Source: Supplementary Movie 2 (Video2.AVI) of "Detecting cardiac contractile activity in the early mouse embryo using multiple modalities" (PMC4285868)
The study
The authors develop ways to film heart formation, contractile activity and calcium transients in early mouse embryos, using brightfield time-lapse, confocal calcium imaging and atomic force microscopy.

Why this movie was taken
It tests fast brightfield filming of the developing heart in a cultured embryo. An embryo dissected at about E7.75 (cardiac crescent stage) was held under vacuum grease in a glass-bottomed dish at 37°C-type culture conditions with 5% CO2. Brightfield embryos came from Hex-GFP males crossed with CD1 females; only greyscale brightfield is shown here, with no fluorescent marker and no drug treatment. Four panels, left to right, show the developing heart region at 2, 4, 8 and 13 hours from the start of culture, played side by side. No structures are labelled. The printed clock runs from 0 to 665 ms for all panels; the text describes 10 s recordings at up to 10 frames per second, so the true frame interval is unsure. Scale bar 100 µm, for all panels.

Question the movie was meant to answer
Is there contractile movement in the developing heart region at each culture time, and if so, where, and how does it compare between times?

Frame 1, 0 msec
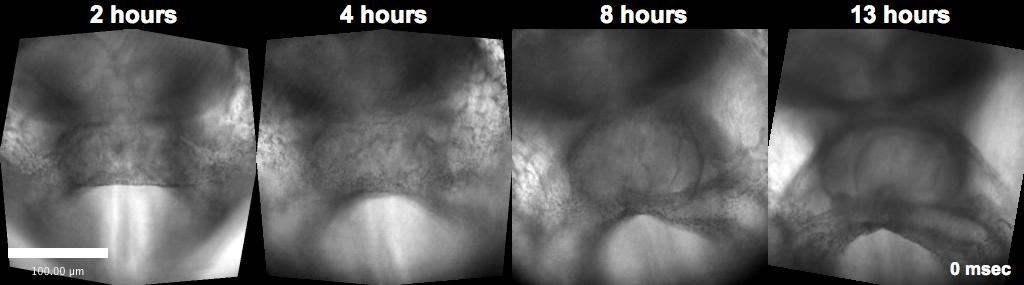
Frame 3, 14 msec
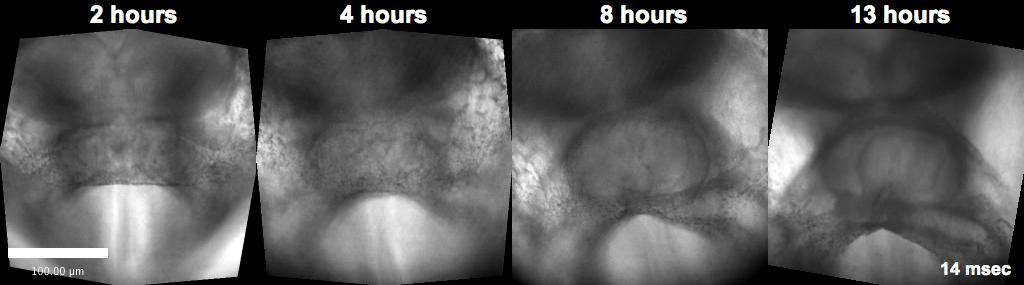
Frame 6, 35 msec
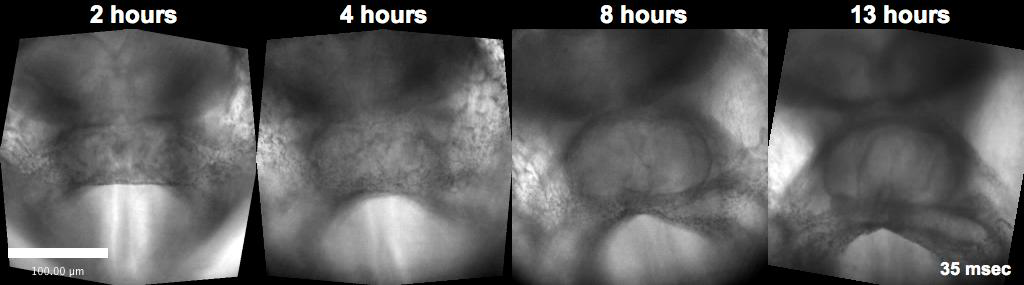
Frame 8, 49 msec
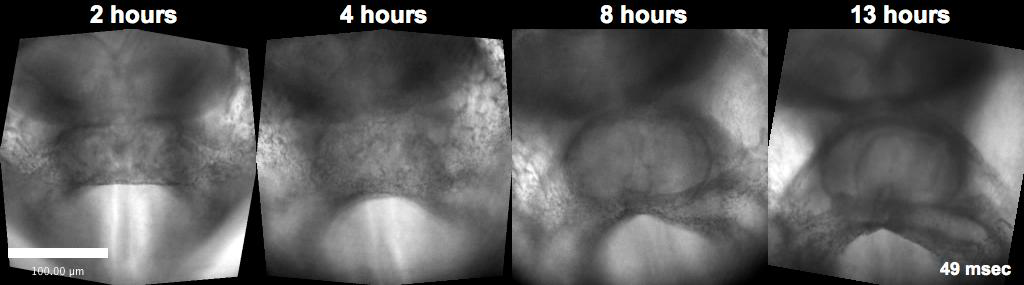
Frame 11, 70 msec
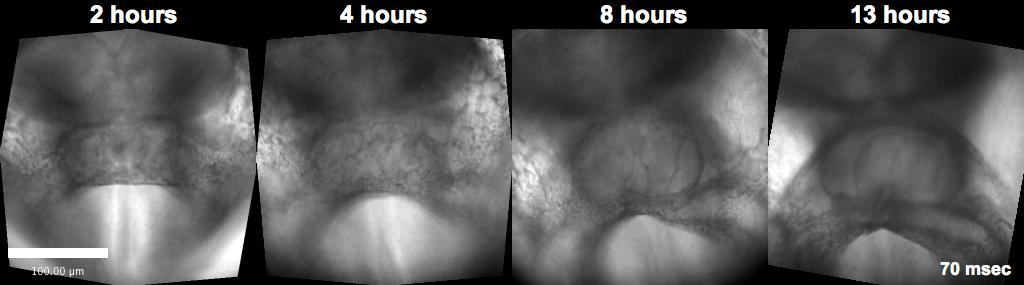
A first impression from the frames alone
The same side of the heart leads every beat from shallow crescent to folded heart. Frames: at all four ages the same image side draws in first and the other follows about one frame later. No reversal was noted in roughly 8-10 beats per age. Established: calcium transients in the crescent can start laterally and cross the midline. Inference: one lateral pacemaker region may keep control for about 11 h of culture while the tissue folds around it, so left-right functional asymmetry may precede looping. The panels probably show one embryo, so they are not four independent cases. Its anatomical left and right are not labelled. Uneven stiffness or a tilted focal plane could also give a fixed order.

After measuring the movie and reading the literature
Right side of mouse heart moves first
In one cultured mouse embryo filmed at four ages between 2 and 13 hours, the embryo's right half of the forming heart began to move about one frame before the left in 36 of 36 beats scored, although film of movement cannot show where the electrical signal starts.

The mouse heart starts beating as a flat crescent, before it loops. The first reader proposed that one image side leads each beat at all four ages. The pixels agree. Using optical flow in mirror-image regions, image-left began to move first in 8/8, 9/9, 9/9 and 10/10 beats at 2, 4, 8 and 13 hours, 36 of 36, by 0.84 to 1.28 frames on average. By the coarser peak-frame score it led in 32 of 36, with four ties and no reversals. Changing regions and thresholds lost one beat in one setting, and relaxation kept the same order.

The reader thought orientation was unknown. Figure 2 prints a compass over these panels: image-left is the embryo's right. The right side therefore moves first.

Three results limit the claim. The only calcium movie, of a linear heart tube, shows no net side-to-side lag and a caudal-to-rostral order. The lag maps are earliest at the lower image-left, but the far image-right edge is not the latest tissue at 2 hours, so this is not a clean sweep. And movement at 2 hours is under a pixel. Tests that would settle the cause, namely calcium or voltage in the same embryo, flipped mounting, many oriented embryos and laterality mutants, cannot be run here.

The order repeats in Movie 4, 9 of 9 beats, and the paper itself says and plots that contraction there starts on the right. It is not stated whether that is a different embryo.

The best-supported explanation is that beats tend to begin in right caudal-lateral heart muscle. A later study with shared authors saw calcium cross the crescent laterally, and a figure caption there describes activity confined to the right under channel block. Uneven stiffness or a grease tether remains possible, because movement is only a proxy for activation. That one pacemaker region keeps control for 11 hours is not shown: four ages were sampled, and early pacing sites are known to shift.

The nearest known result is the source paper's own right-first recording. What remains new is narrow: the same side leads at four ages in one embryo, before looping. Early inflow asymmetry of shape is known; whether timing is biased across embryos is untested. The printed clock implies over 700 beats per minute, so delays are given in frames.

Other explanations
1. Simultaneous activation, with mechanics lagging on one side (stiffness, vacuum-grease tether, passive pull): about 25%. For: no lag in the calcium movie; image-right edge blocks are not late at 2 h; motion only. Against: relaxation shows the same order, the sides move inward oppositely, and it repeats in Movie 4.
2. Tilted focal plane or imaging artefact: about 10%. For: oblique views, sub-pixel motion at 2 h. Against: timing was scored on each side's own amplitude and held over ROIs and thresholds.
3. Bilateral lateral starts with caudal-to-rostral spread, the right only slightly ahead: a variant of the best explanation, not excluded. For: early lower-right blocks, the calcium movie's caudal-rostral order, bilateral foci in PMC5059139.
4. The side is chance, random between embryos: not excluded, about 40% as an account of the SIDE; compatible with any of the above. One embryo here, at most two with Movie 4, which may be the same embryo.
5. Flipped image: unlikely; Figure 2's compass and Figure 5's 'right' agree, though both are the authors' labels.

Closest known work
Nearest: PMC4285868 (source, opened). Same: right-first contraction, stated and plotted for the Movie 4 recording. New here: the same side leads at all four sampled ages of Movie 2.
PMC5059139 (opened, passages): bilateral lateral foci at one rate; lateral calcium spread across the midline at stages 1-3, switching to caudal-rostral at the linear tube; right-sided confinement under channel block. Differs: the passages read do not say which side normally leads, nor follow one embryo. Its switch to caudal-rostral does not match a simple persisting side lead at 8-13 h.
PMC8068396 (opened, passages): early inflow pacing sites shift; no side given in the passages read.
PMC11357989 (opened, passages): Nodal-controlled inflow shape asymmetry before looping; shape, not timing.
PMC6481585 (opened, passages): later sinus venosus anatomy; not close.
PMC5747520, PMC9409458: search hits only, not opened. Older electrophysiology outside open access was not searched.

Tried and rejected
- Rigid drift or stage shake: rejected (background flow subtracted, opposite side motion).
- ROI or threshold choice: rejected as a cause (4 ROI pairs x 3 thresholds; one beat in one setting failed).
- Repeat in calcium: came out against (Movie 3 lag -0.02 frame). Its left half rises slightly higher early and falls later, so a rise-only test might differ; not run, and the colour map may saturate.
- A smooth right-to-left sweep: not upheld, because the far image-right edge is not the latest tissue at 2 h.
- Conflict between image-left-first in Movie 4 and the paper's 'right': resolved by Figure 2's compass, assuming Movie 4 has the same head-up ventral view.
- Conduction speed: not calculated; the printed clock and scale bar are unreliable.

